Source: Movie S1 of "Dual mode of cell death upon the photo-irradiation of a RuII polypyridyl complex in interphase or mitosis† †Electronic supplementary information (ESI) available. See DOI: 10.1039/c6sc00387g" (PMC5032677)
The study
The authors treat cultured human cells with Ru65, a ruthenium(II) polypyridyl complex that earlier work found in the nucleus and that produces singlet oxygen under UV-A light. They ask how cells respond when the compound is activated by light.

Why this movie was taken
It follows living U2OS cells (human osteosarcoma line) treated with Ru65 and activated with UV-A (1.29 J/cm2), to document their appearance over time. It is a single panel of greyscale transmitted light (phase contrast according to the paper), with no fluorescent marker. The legend gives four frames per hour (one every 15 min) over 16 h; the file has 70 frames, slightly more than that implies. No clock is printed, and the delay between irradiation and the first frame is not stated. The scale bar at lower right appears to read 0.05 mm (50 µm). The identification rests on the cell type, absence of fluorescence and frame count, since the file itself carries no movie number.

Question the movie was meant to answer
Does the appearance of the cells change in the hours after light activation of Ru65, and if so how and when?

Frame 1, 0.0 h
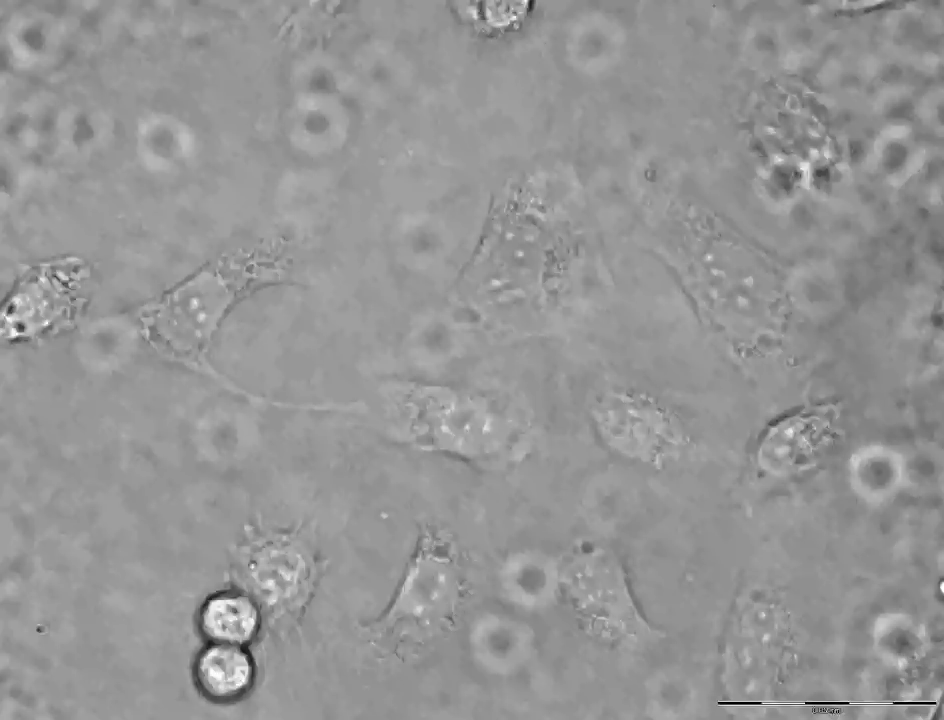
U2OS osteosarcoma cells normally live flat on the dish, held by actin-linked adhesions, crawling behind thin lamellae and rounding up only briefly to divide. Contrast here comes from differences in refractive index and thickness, so it reports shape, adhesion and organelle texture, but not where Ru65 is. Earlier work places Ru65 in the nucleus; there, UV-A would drive it to make singlet oxygen, which is short-lived and oxidises DNA and proteins close to its source. The experiment asks whether that brief, local chemical injury later becomes a visible change in the whole cell.

At this first frame most cells are still attached and spread. Their smooth nuclei contain compact bodies, probably nucleoli, surrounded by granular cytoplasm rich in organelles and vesicles. Several have concave, taut edges between anchoring points, and one keeps a long, thin process, so adhesion and cytoskeletal tension persist. A few cells are more compact and granular, and some edges bear fine spikes, possibly retraction fibres, which could be early stress or ordinary variation. Two touching round cells, each about 14 µm across, are probably daughters of a recent division, although detaching or dying cells can look similar. The interval since irradiation is unknown, so this is not a true pre-light baseline.

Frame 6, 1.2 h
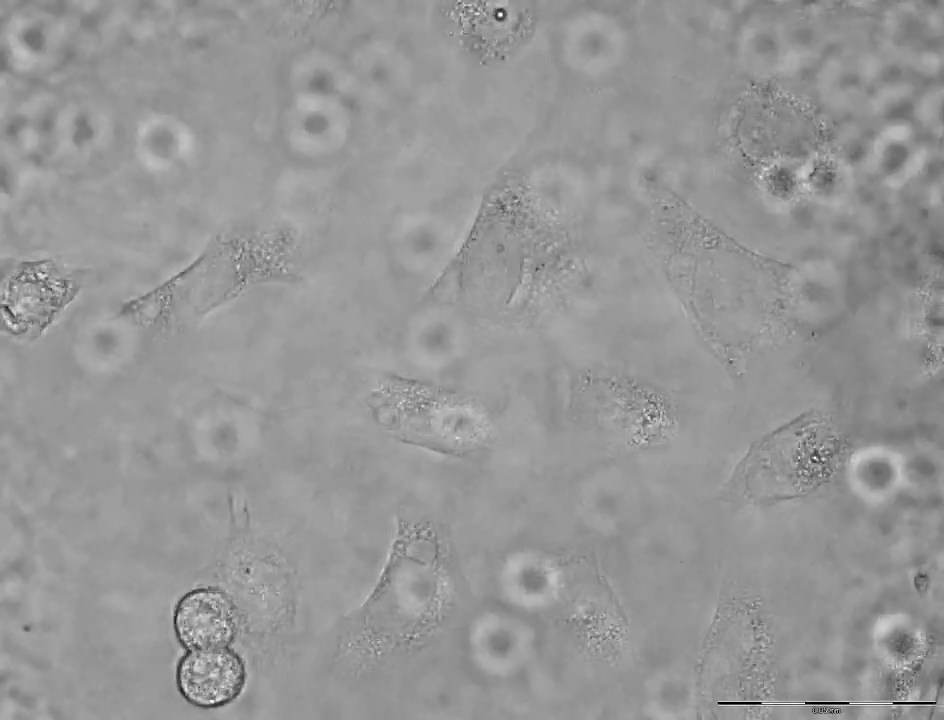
The attached cells keep remodelling their adhesions and shape over this first hour, and the first clear vacuoles come into view, with no sign of collapse. A rounded compartment about 3 µm across shows at one end of the central cell by 0.9 h; by 1.2 h a second lies beside it, and angular ones lie against the nucleus of the largest cell. Focus is changing, so they may have formed earlier. The cell with the long process draws its body away from the process base, but the process is not pulled in: its near half stays in place as a faint line while its far end fades. A compact cell below the largest one spreads flatter, so it can still build adhesions.

Nucleoli fade in nearly all nuclei between 0.5 and 0.7 h, and some return with reversed contrast by 1.2 h, which points to a focus shift rather than nucleolar damage.

The two round cells remain paired and have not flattened. Daughters usually begin respreading within about an hour, so delayed mitotic exit, poor re-adhesion or injury now competes with my simple recent-division reading.

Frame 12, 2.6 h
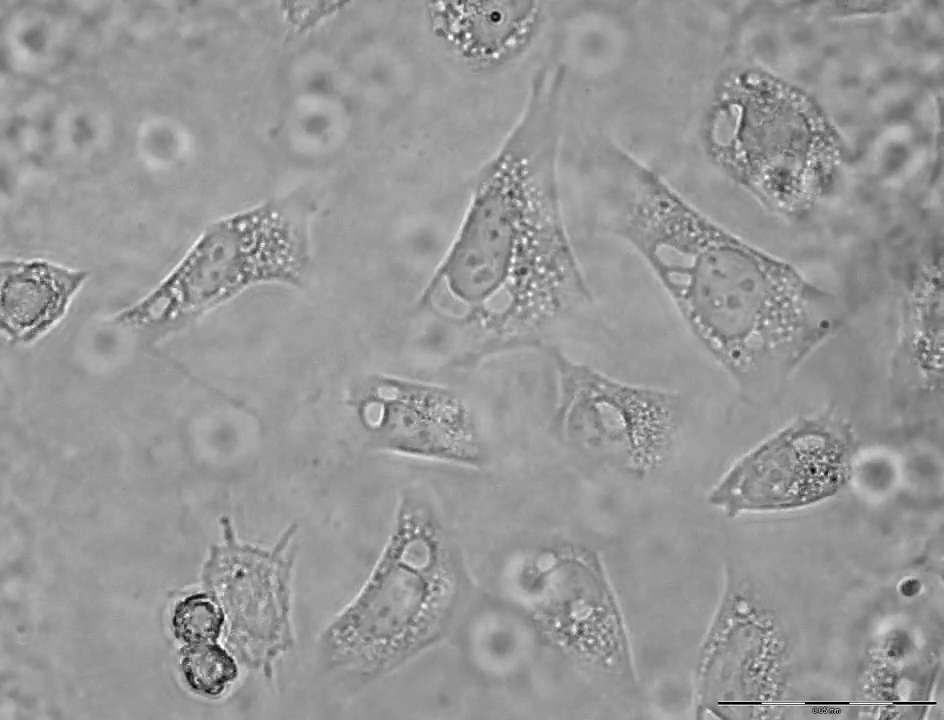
Vacuolation now spreads through the attached cells, the first widespread change in cell state. By 1.4 to 1.6 h small clear vesicles crowd around most nuclei, and larger compartments, up to roughly 7 µm, lie against them. This is real swelling and not only sharper focus: one of the central cell's two vacuoles doubles in area between 1.6 and 2.6 h, from about 10 to 20 µm2, and both turn from round to angular as they press between nucleus and cell edge. Water or engulfed fluid is probably accumulating in endosomes, macropinosomes, lysosomes or ER after oxidative injury upsets ion or membrane traffic. Phase contrast cannot identify which.

Nucleoli are distinct again, now dark instead of bright, so their earlier fading was focus, not dissolution. Taut edges and the persisting thin process show that adhesion and tension continue, although the cell beside the round pair draws in its margin, leaving spikes that are probably retraction fibres.

The round pair never respreads: both cells shrink and become dense, mainly after 2.1 h, from about 14 to 11 µm across. Dying daughters now seem likelier than delayed respreading, though shrinkage alone does not prove apoptosis.

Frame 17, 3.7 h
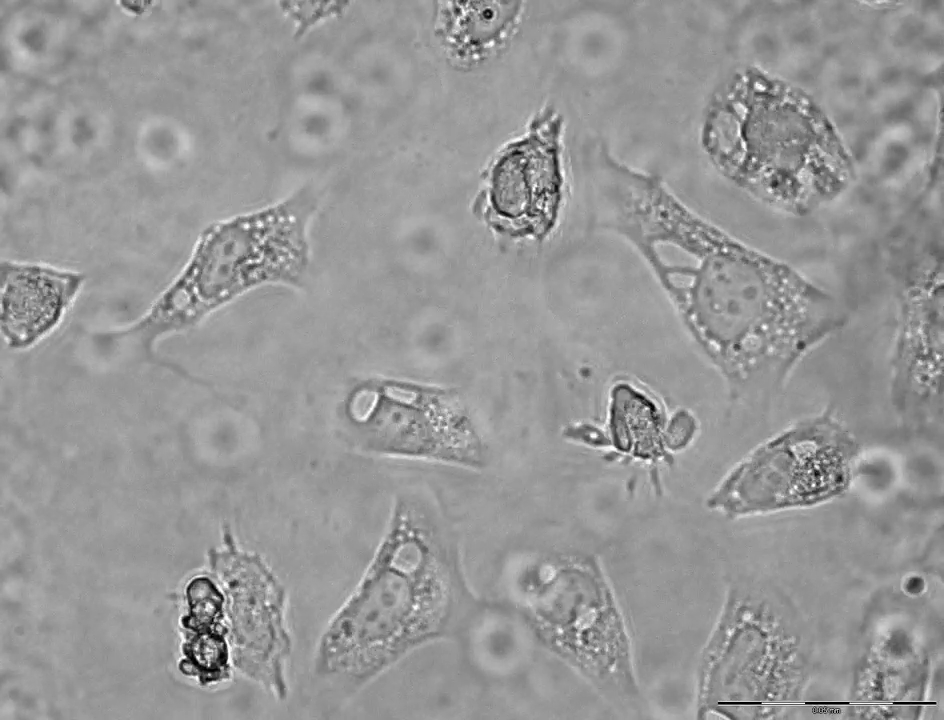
Individual cells now abruptly lose their spread shape, while vacuolated neighbours stay attached. The small cell below the large central one contracts between 3.0 and 3.2 h, leaving spikes that are probably retraction fibres, with its large clear vacuole still bright beside the nucleus. By 3.5 h the vacuole is no longer distinct, and a smooth dense cap, probably a bleb, swells beside a granular mass, with cytoplasmic lobes left on either flank. The large cell stays spread through 3.5 h, its two juxtanuclear vacuoles rounded, then shrinks from about 65 to 30 µm long within one 15-min interval. Its nucleus remains outlined and unfragmented, but its large vacuoles can no longer be made out.

Such speed suggests that actomyosin tension overcomes many adhesions once damage crosses a threshold, rather than ordinary crawling. Shrinkage and blebbing fit apoptosis, but the vacuolation and intact nuclear outline leave other death routes open. A vacuole that outlasts contraction, and similar vacuoles in cells still spread, show that swelling and collapse are separable.

The round pair buds out blebs by 2.8 h, strengthening the dying-cell reading. Staggered timing probably reflects cell-to-cell differences in Ru65 dose or repair.

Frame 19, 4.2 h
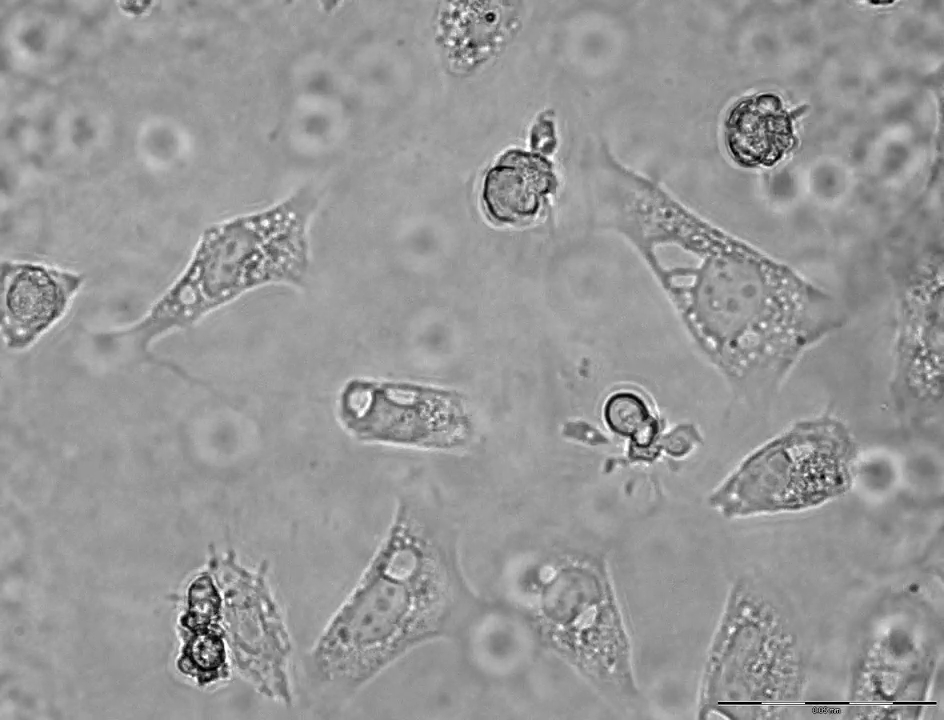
Damage keeps tipping cells one at a time from attached to collapsed, and collapse now has a recognisable sequence: abrupt contraction, then blebbing. The upper-right vacuolated cell contracts from about 40 µm long to a spiky ball of about 16 µm between 3.7 and 3.9 h; by 4.2 h its surface carries crowded round blebs. The spikes are probably retraction fibres; the blebs suggest that cortical contractility is pushing membrane off a weakened actin cortex, as in apoptosis, though this does not identify the death route.

The large cell that collapsed earlier rounds into a lobed body with a separate process. The small one divides by 4.2 h into a smooth, dense sphere of about 10 µm and a granular clump joined by a narrow neck, so cytosol and clustered organelles are separating within one cell. Its two side lobes stay put and become angular, so they are probably anchored cytoplasmic remnants.

The central vacuolated cell draws in its corners after 3.9 h, perhaps entering the same sequence. The largest vacuolated cell stays spread with distinct nucleoli, again separating vacuolation from immediate collapse.

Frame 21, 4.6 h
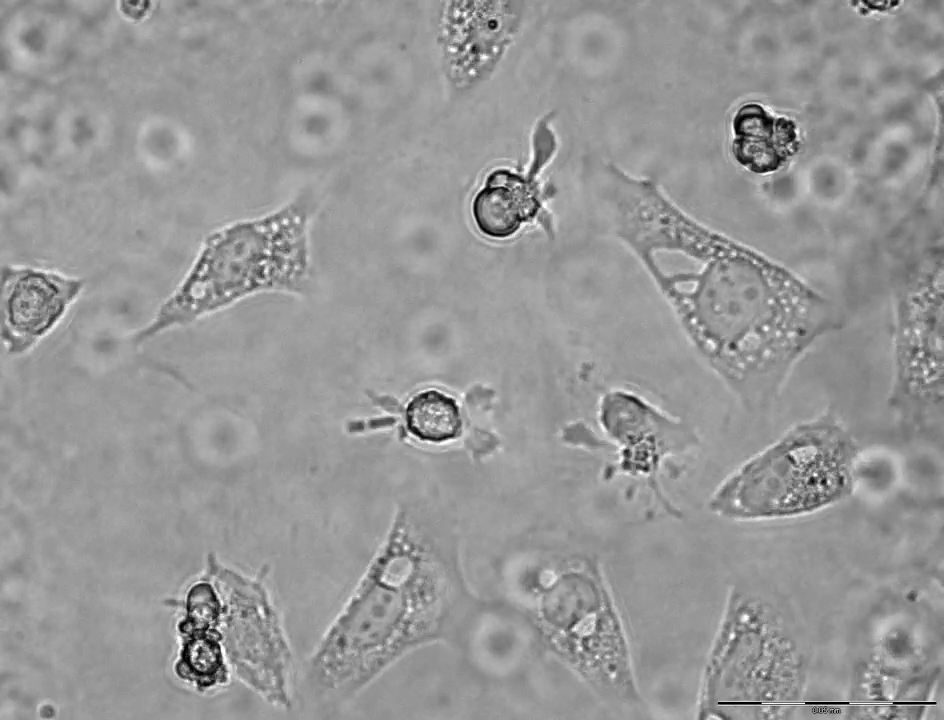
The central vacuolated cell completes the collapse suggested by its retracting corners: it shortens from about 30 to 20 µm by 4.4 h, then rounds to about 12 µm by 4.6 h. It leaves flat cytoplasmic pads near its former corners and a beaded strand. Cortical contraction thus seems to pull the body away from edges that stay anchored. Its large vacuoles are no longer distinct by 4.6 h, perhaps hidden by rounding, or emptied.

Already collapsed cells progress further. The upper-right cell's crowded blebs give way to fewer, larger lobes beside a granular clump; the large collapsed cell separates similarly. Blebs are probably expanding or fusing while organelles stay clustered. The small cell's dense sphere broadens and loses its sharp rim, possibly through membrane leakage and dilution, although flattening could look alike.

The bipolar cell narrows its trailing end into a tapered stalk, but its long thin process stays in place on the dish, so the body shortens while distant adhesions hold. The largest vacuolated cell remains spread with distinct nucleoli, so timing still varies cell by cell.

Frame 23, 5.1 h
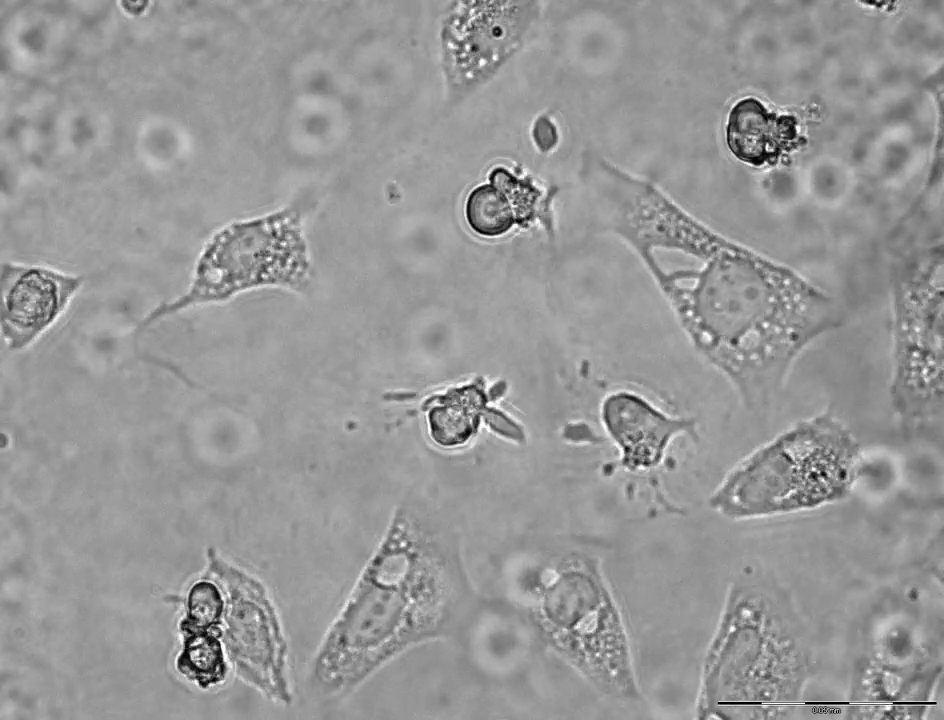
Contraction now passes into blebbing in the central cell, the same order as in its neighbours. Its round body stays compact at 4.9 h, then breaks into smooth lobes and a granular mass by 5.1 h. Its flat cytoplasmic pads narrow and thicken into dense blades by 4.9 h, so residual actomyosin tension or membrane recoil probably still acts at the anchored edges.

The large collapsed cell severs its long process by 4.9 h; the fragment, about 16 µm long before, shortens to an island of about 9 µm. Its main bleb stays smooth while organelles remain clustered opposite. The upper-right cell has small particles beside its clump by 5.1 h, probably shed fragments. The small collapsed cell becomes one broader, sharply rimmed body, which weakens my leakage reading: fluid redistribution or bleb flattening fits as well.

The bipolar cell draws its body in, perhaps approaching collapse. The largest vacuolated cell stays spread, its vacuoles and nucleoli intact.

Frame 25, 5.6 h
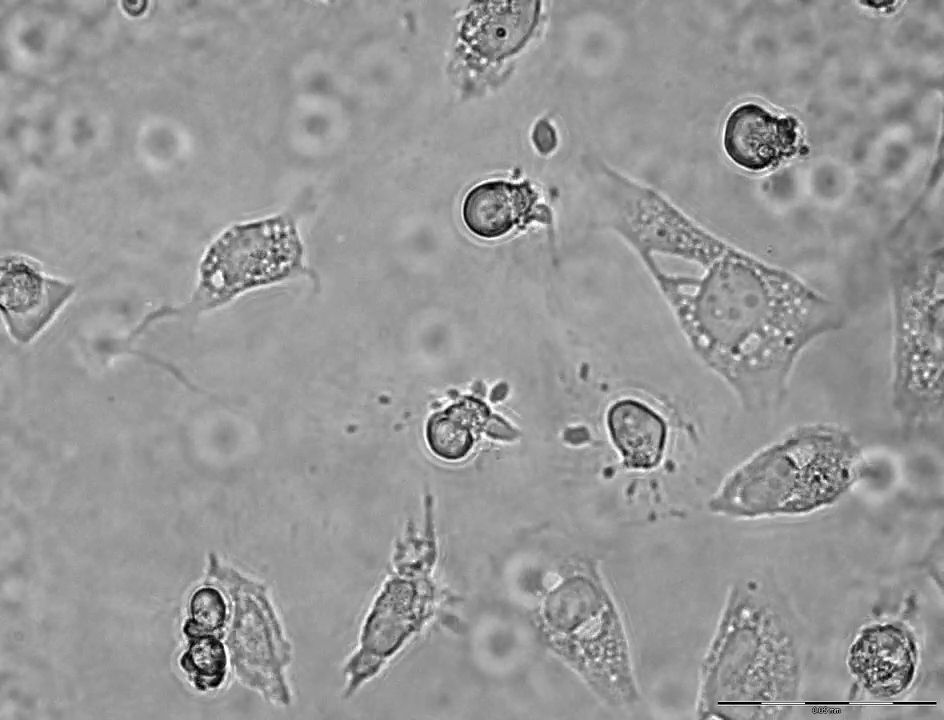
Two more vacuolated cells cross from spread to collapsed, so the wave of cell failure continues. The one beside the round pair's neighbour starts drawing in its broad flank by 5.3 h with its large vacuole still distinct. By 5.6 h its body is a spindle about 10 µm wide, pinched off from a spiky cytoplasmic end, and the vacuole can no longer be made out. Vacuole loss therefore accompanies contraction rather than triggering it, although compression could simply hide it. The bottom-right cell rounds to a granular ball of about 16 µm in one interval.

In earlier casualties, smaller lobes give way to one broad, smooth dome opposite the clustered organelles, probably as blebs merge over a failing actin cortex. One of the central cell's anchored blades breaks into droplets by 5.3 h, suggesting that the thin membrane strand lost internal cytoskeletal support.

The bipolar cell and the top cell retract their margins, perhaps approaching collapse. The largest vacuolated cell remains spread.

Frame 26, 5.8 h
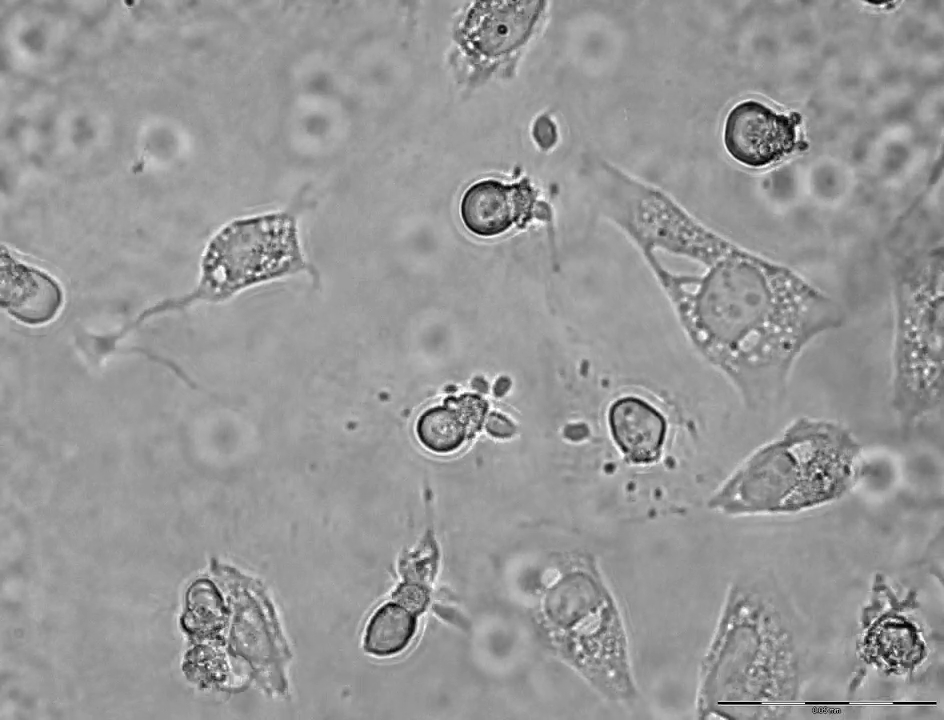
The round pair, the earliest casualties, now seem to lose their membrane barrier. Both were dense and dark-rimmed at 5.6 h; by 5.8 h the lower one is a pale granular mass beside a faint clear bleb, and the upper one holds a clear crescent over clumped contents. Neighbouring collapsed cells keep sharp rims, so a focus shift is unlikely; leakage and dilution of cytosol, as in secondary necrosis, fit better. This comes about three hours after the pair's first blebs, but only a dye-exclusion test would prove permeability.

Younger casualties go from contraction to blebbing. The spindle-shaped cell's body becomes a smooth, dense lobe about 14 µm long beside a smaller granular lobe, still tied to its anchored end. At the left edge, a flat cytoplasmic corner gives way to a smooth dome within one interval. The bottom-right cell still contracts, leaving thick spiky remnants.

The largest vacuolated cell stays spread, with nucleoli distinct.

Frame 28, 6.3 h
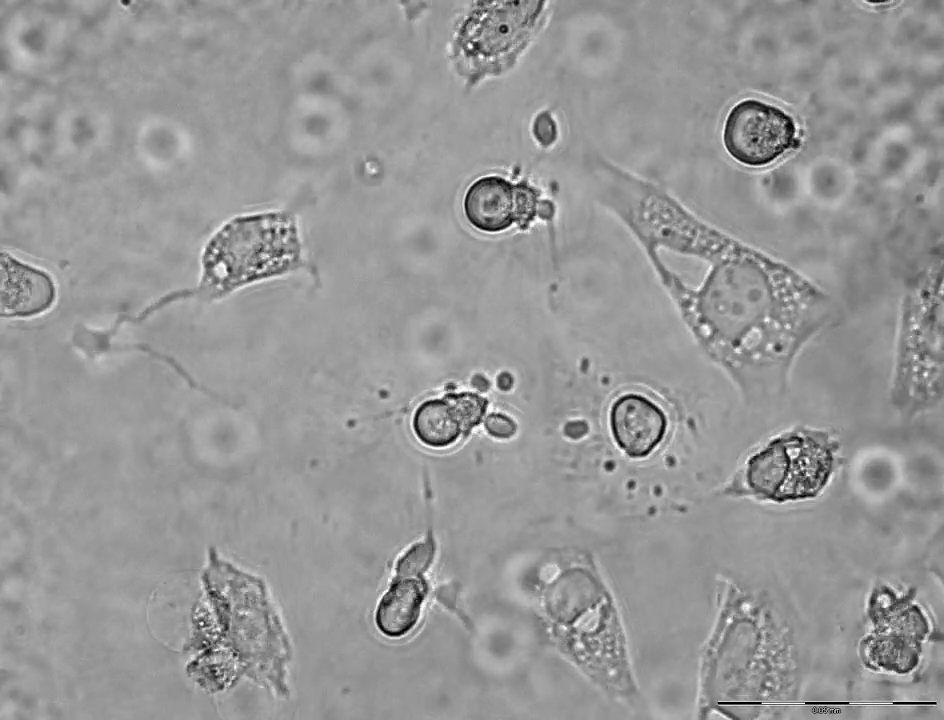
Membrane failure in the round pair now looks much more secure. By 6.0 h both cells have lost their dense, rimmed outlines, leaving flattened granular remnants beside a very faint bubble about 16 µm across. Such a ghost-like bleb suggests that water entered while soluble proteins leaked out, as in secondary necrosis.

Contraction claims another vacuolated cell, the one beyond the small collapsed cell: it holds its length at 6.0 h, then shortens from about 35 to 20 µm by 6.3 h. Its nuclear outline sharpens unbroken, and a small clear vacuole remains beside it, so vacuoles can survive collapse, at least compressed. The bottom-right cell moves from spiky contraction to broad lobes, and the spindle-shaped cell's anchored end also rounds into a smooth lobe, repeating the sequence.

The largest cell stays spread with distinct nucleoli, but the strand dividing its two juxtanuclear compartments disappears after 6.0 h, leaving one taut triangular space. Vacuole fusion is likely; its straight edges also allow a tension-opened gap through thin cytoplasm.

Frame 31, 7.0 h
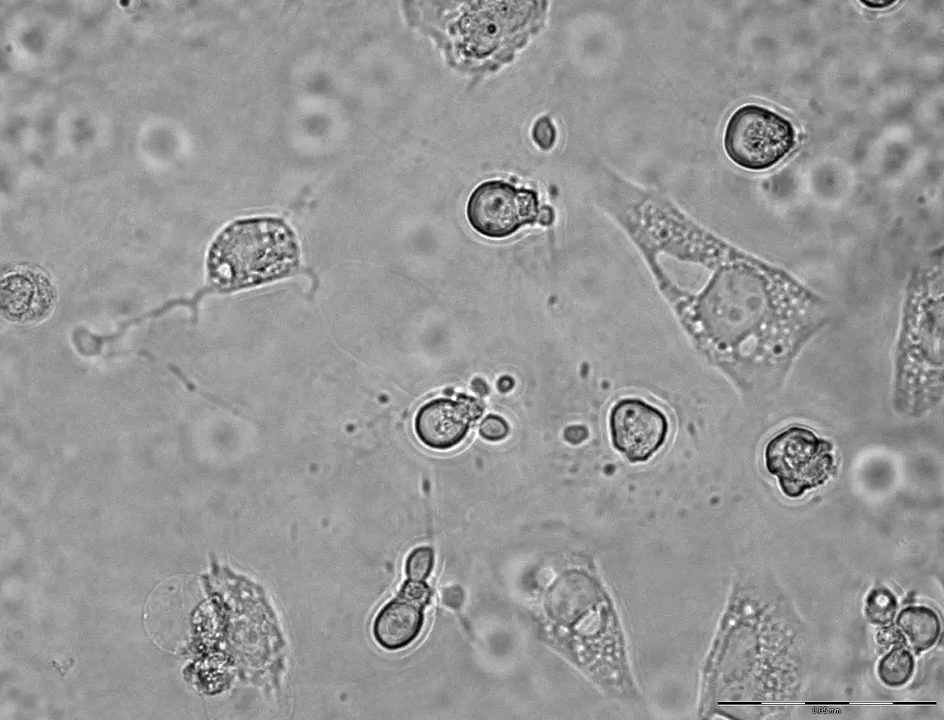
The left-edge cell probably loses its membrane barrier. It rounds into a smooth, rimmed body by 6.7 h, then within one interval becomes a pale granular disc with a ring-like outline, perhaps its nucleus. Nearby dead cells keep their dark rims, so leakage of soluble protein is likelier than a focus change. This comes little more than an hour after its dome appeared, against about three hours in the round pair, so the delay from blebbing to leakage varies.

Some dense bodies left around the small collapsed cell fade between 6.3 and 6.7 h while the cell itself stays dark-rimmed, so these were probably sealed fragments that failed on their own.

The recently contracted right-hand cell releases its tail by 6.5 h, then blebs by 7.0 h; its clear vacuole is no longer distinct. The bottom-right cell's lobes resolve into three smooth spheres around a granular clump, consistent with cytosol-filled blebs excluding organelles.

The top cell broadens with a ruffled margin, so it can still protrude after its earlier retraction. The bipolar cell's far pad rounds up while one strand beads. The largest cell and its triangular space stay stable.

